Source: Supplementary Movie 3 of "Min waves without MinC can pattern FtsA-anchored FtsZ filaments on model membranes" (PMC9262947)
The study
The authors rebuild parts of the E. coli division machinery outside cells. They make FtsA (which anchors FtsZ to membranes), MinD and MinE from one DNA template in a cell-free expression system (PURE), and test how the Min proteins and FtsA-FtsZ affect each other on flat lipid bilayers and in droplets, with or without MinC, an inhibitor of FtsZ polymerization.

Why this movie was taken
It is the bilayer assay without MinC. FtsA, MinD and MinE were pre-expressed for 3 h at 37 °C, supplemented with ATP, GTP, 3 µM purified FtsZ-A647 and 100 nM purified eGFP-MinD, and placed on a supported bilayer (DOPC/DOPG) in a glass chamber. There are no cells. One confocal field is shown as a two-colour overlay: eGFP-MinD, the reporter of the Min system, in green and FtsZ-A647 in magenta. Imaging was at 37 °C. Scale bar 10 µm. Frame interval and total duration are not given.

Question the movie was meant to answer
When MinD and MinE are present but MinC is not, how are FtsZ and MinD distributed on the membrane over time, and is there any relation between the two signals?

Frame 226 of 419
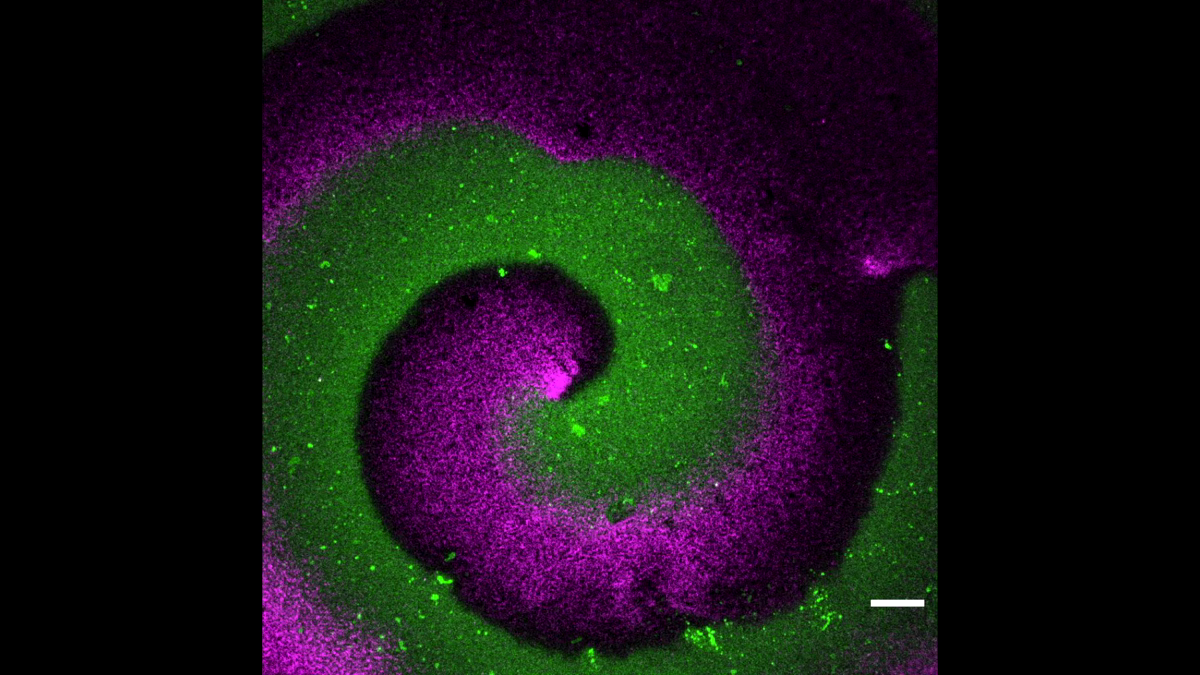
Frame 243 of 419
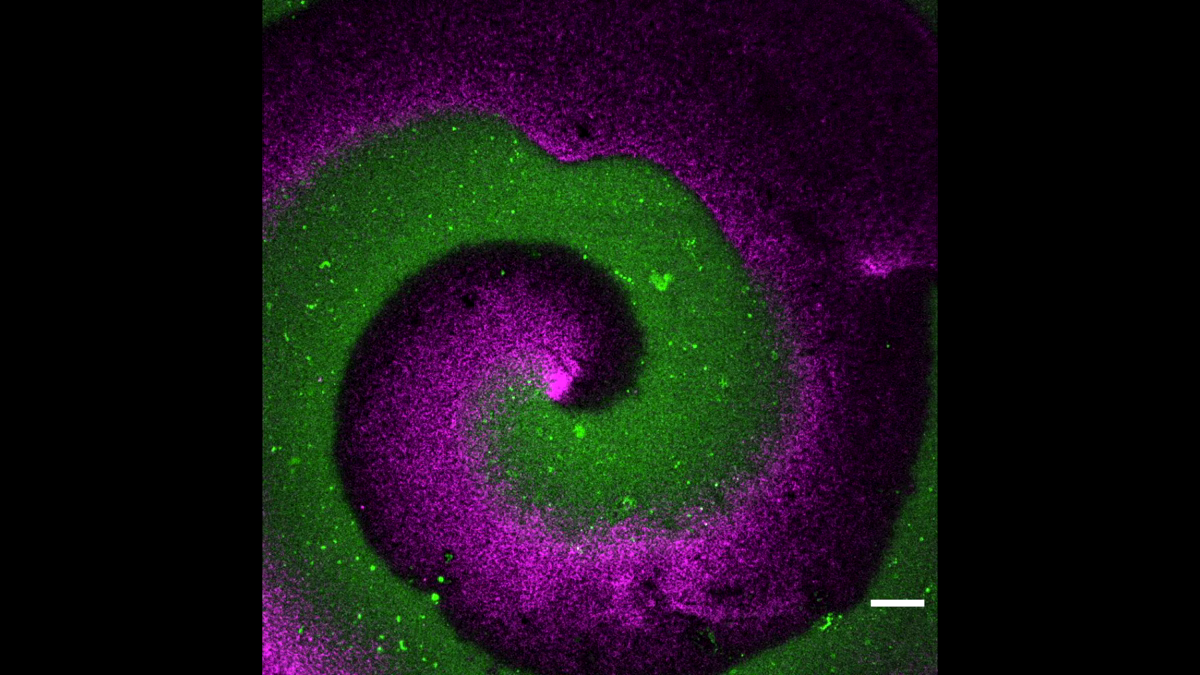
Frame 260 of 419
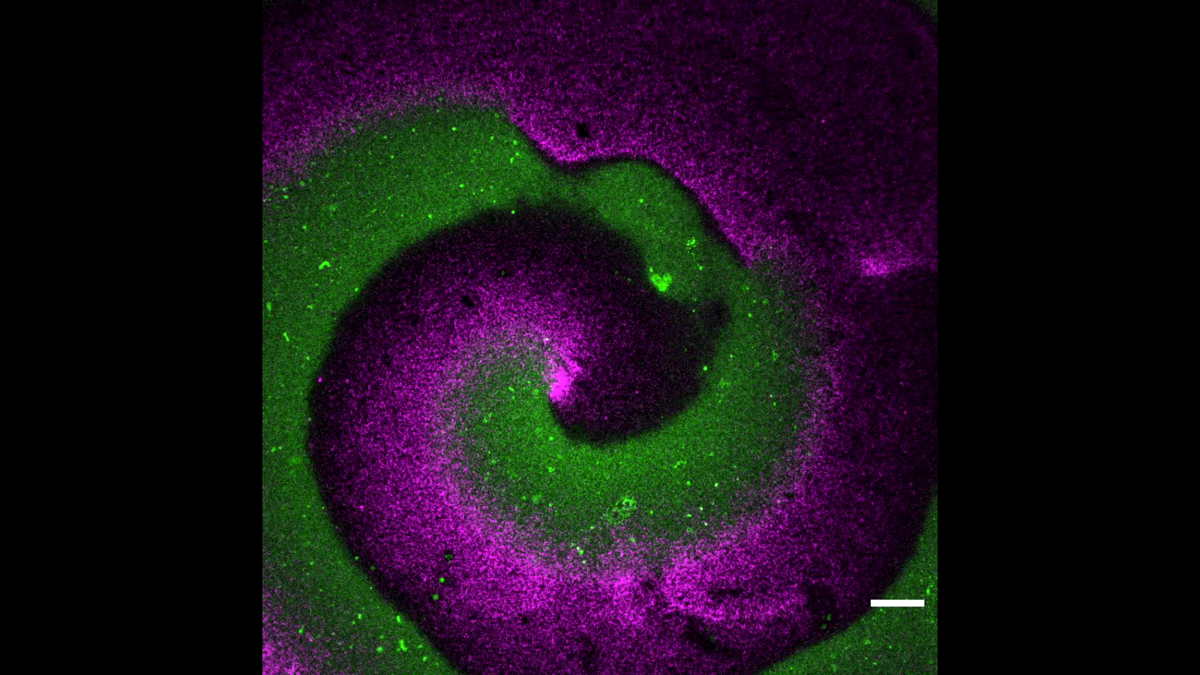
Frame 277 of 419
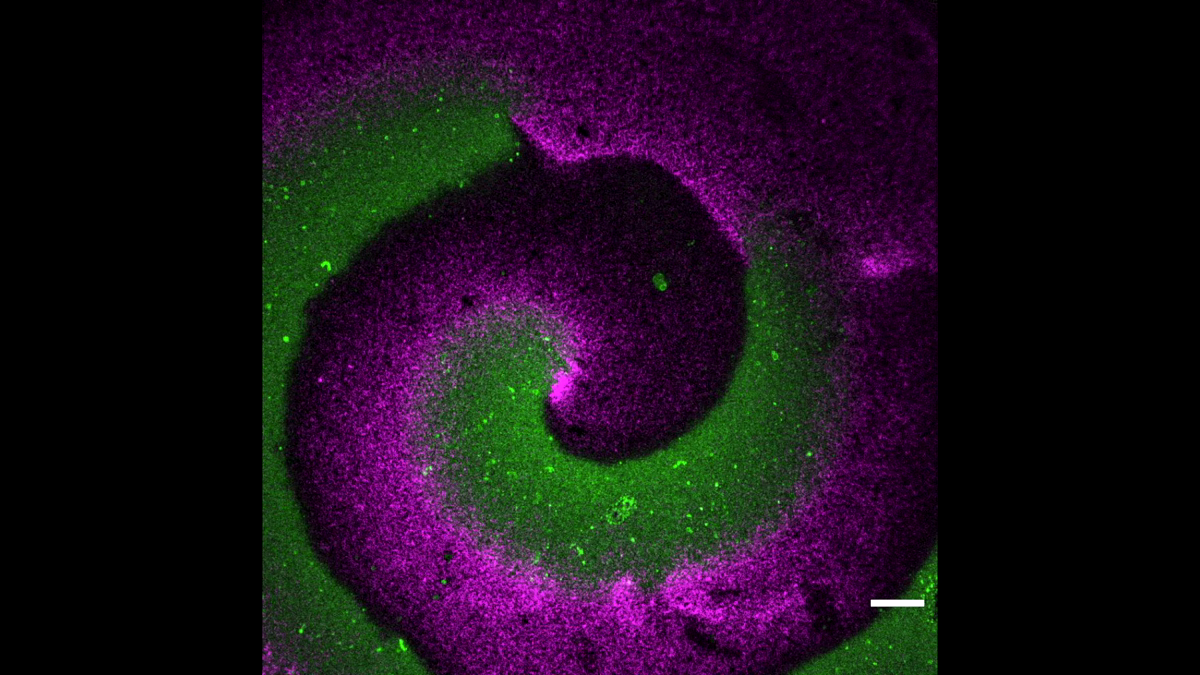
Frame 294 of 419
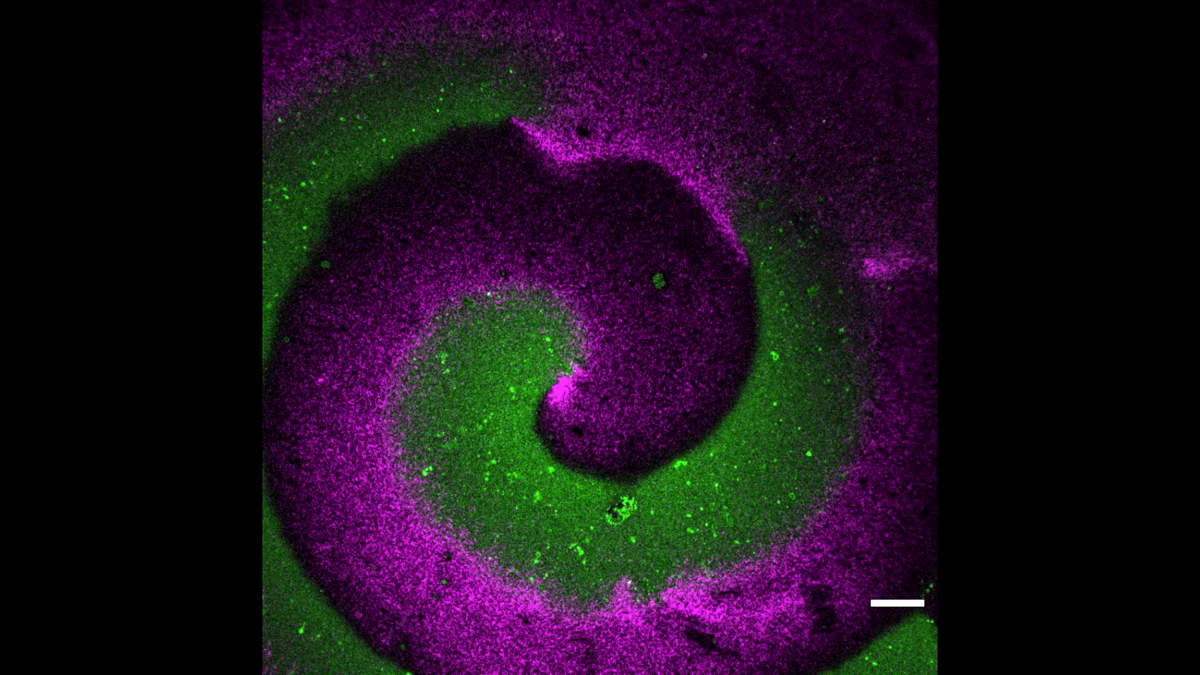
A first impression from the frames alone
MinD front stalls against dense FtsZ, turns into a release edge, and the wave breaks there. Seen: MinD's diffuse front slows along tens of micrometres facing FtsZ (226-248), and its edge sharpens. A strip poor in both proteins opens there (260), and the MinD behind it is gone by 277, while the front keeps advancing on both sides. FtsZ along the stalled line grows denser throughout. Inference: the coupling may run both ways. MinD displaces FtsZ, but FtsZ left long enough may resist MinD binding, stall the front and break the wave into two free ends. The background only asks how the two signals are distributed, so FtsZ reshaping the Min wave would be an extra result. A membrane defect at the notch, or the refractory state of an old MinD band, could produce the same stall.

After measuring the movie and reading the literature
MinD wave stalls, then breaks; FtsZ gathers afterwards
In one event on an artificial membrane, a 50-micrometre stretch of a travelling MinD wave stopped and the wave broke there, but FtsZ along the line was sparse when the wave slowed and became dense only later, so dense FtsZ probably did not start the stop; what did remains untested.

The cause of this event cannot be proved from the movie: no field was imaged without FtsZ, MinE is not visible, and there is one complete event.

What is seen: MinD travels as a rotating spiral and FtsZ fills the membrane between its bands. Using the 39 distinct images, the front up and right of the core slows from 15-17 px per image to zero, its edge becomes about five times steeper, and it then retreats. The static line is about 50 um long. The MinD behind it empties, leaving two free ends.

The order of events does not fit dense FtsZ as the trigger. At slowing, FtsZ 3-7 um ahead was the sparsest of four sectors, about 43 units, while other sectors moved at 9-13 px per image into 72-144. In 3 of 3 segments the front had just swept FtsZ peaking at 59-91. FtsZ on the line rose afterwards, to 111 in the middle and 153 at the notch, and a later wave cleared the middle of that ridge. With the event removed, speed did not fall with FtsZ: 1 of 83 FtsZ-rich blocks was slow. The exception is the small notch, which carried FtsZ from the first image.

My best account, about 55%, is a front blocked in freshly vacated membrane beside a fixed flaw, with FtsZ gathering at the stopped edge. The previous MinD band had left 5-6 images earlier, against 8-9 in other sectors, and outside the event fronts were moderately faster after longer intervals (rho 0.37). Three results weaken it. The front did not restart after 9-11 images. Of 11 slow blocks elsewhere, 7 had long intervals, and the short-interval blocks there were mostly retreating edges, so there is no clean replicate. Low-FtsZ blocks with normal intervals were fast, as mild FtsZ drag would also predict. A flaw alone, or a ridge that holds an already stopped front, therefore stays possible. The notch slowed again one turn later, but the movie ends.

No comparable stall appeared in 0 of 3 other movies, a weak negative. The paper does not describe the stall, but proposes that FtsA-FtsZ alters Min waves and prints narrow FtsZ lines between Min domains in Figs S3a and S5. Ramm et al. saw streptavidin accumulate where MinDE waves collide and at spiral edges. What remains new is one local stop-and-break with FtsZ collecting along it.

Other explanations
A. Dense FtsZ starts the stall (first reader): about 8%. Against: sparse FtsZ at onset in the sector, no negative relation of speed to FtsZ outside it, denser ridge later cleared in the middle. For: close-in FtsZ high at the notch at u10-11; speed-FtsZ rho -0.53 inside the event, though FtsZ there rises after speed falls.
B. FtsZ ridge holds a front stopped for another reason: about 20%. It may act together with the best explanation, so these figures are not exclusive. For: no restart at u17-19; the notch ridge (103-106) still has less MinD (31-38) than its inner side (50-69) at u36-38; some slow blocks of the second turn face FtsZ 70-79 raw. Against: the middle ridge is swept away, and blocks above 1.1 FtsZ are rarely slow (1 of 83).
C. Membrane flaw or debris as the main cause: about 25%, raised because the recovery-time account has no clean replicate. For: fixed notch, dark spot, FtsZ patch and bent trailing edge before the stall. Against: no mark was seen beforehand on most of the 50 um line.
D. Artefact: about 2%. Only distinct images used, local normalisation for vignetting, neighbouring fronts keep moving. Limits: 8-bit composite only; 0.05-0.1% magenta saturation.

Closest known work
PMC6158289 (Ramm 2018; opened, passages) is nearest. Same: MinDE displaces membrane-bound proteins, and lipid-anchored streptavidin accumulates where waves collide or at spiral edges; MinDE wavelength and velocity were unchanged by mCh-MTS cargo. Left as new: a local stop of one front with FtsZ collecting along it and the wave breaking there, in one event.
PMC9262947 (source; opened). Same: counter-oscillation, wavelength effect, narrow FtsZ lines in S3a and S5a,b. Differs: no stall or break described.
PMC6823393 (Godino 2019; opened, passages only). Same: cell-free MinDE waves with FtsA-FtsZ. Differs: no stall in the passages returned.
PMC13441843 (abstract only): generic model of waves crossing a weakly excitable region; not Min.
Searches for Min wave pinning, break or collision gave no direct precedent; titles and abstracts of open papers only.

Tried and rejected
Rejected: dense FtsZ starting the stall, by sector comparison, three thresholds, three distances and partial correlations and by blocks with the event removed. Rejected: dense FtsZ as a lasting barrier along the whole line; it persists at the notch. Withdrawn: the pooled speed-versus-interval table of a check as independent support, because its shortest bins contain the event itself and retreating edges. Set aside: within-sector rho -0.53, confounded with time. Front tracking in this sector after u24 is noisy (-9 to 60 px/image). Rejected: repeated frames and vignetting as source.

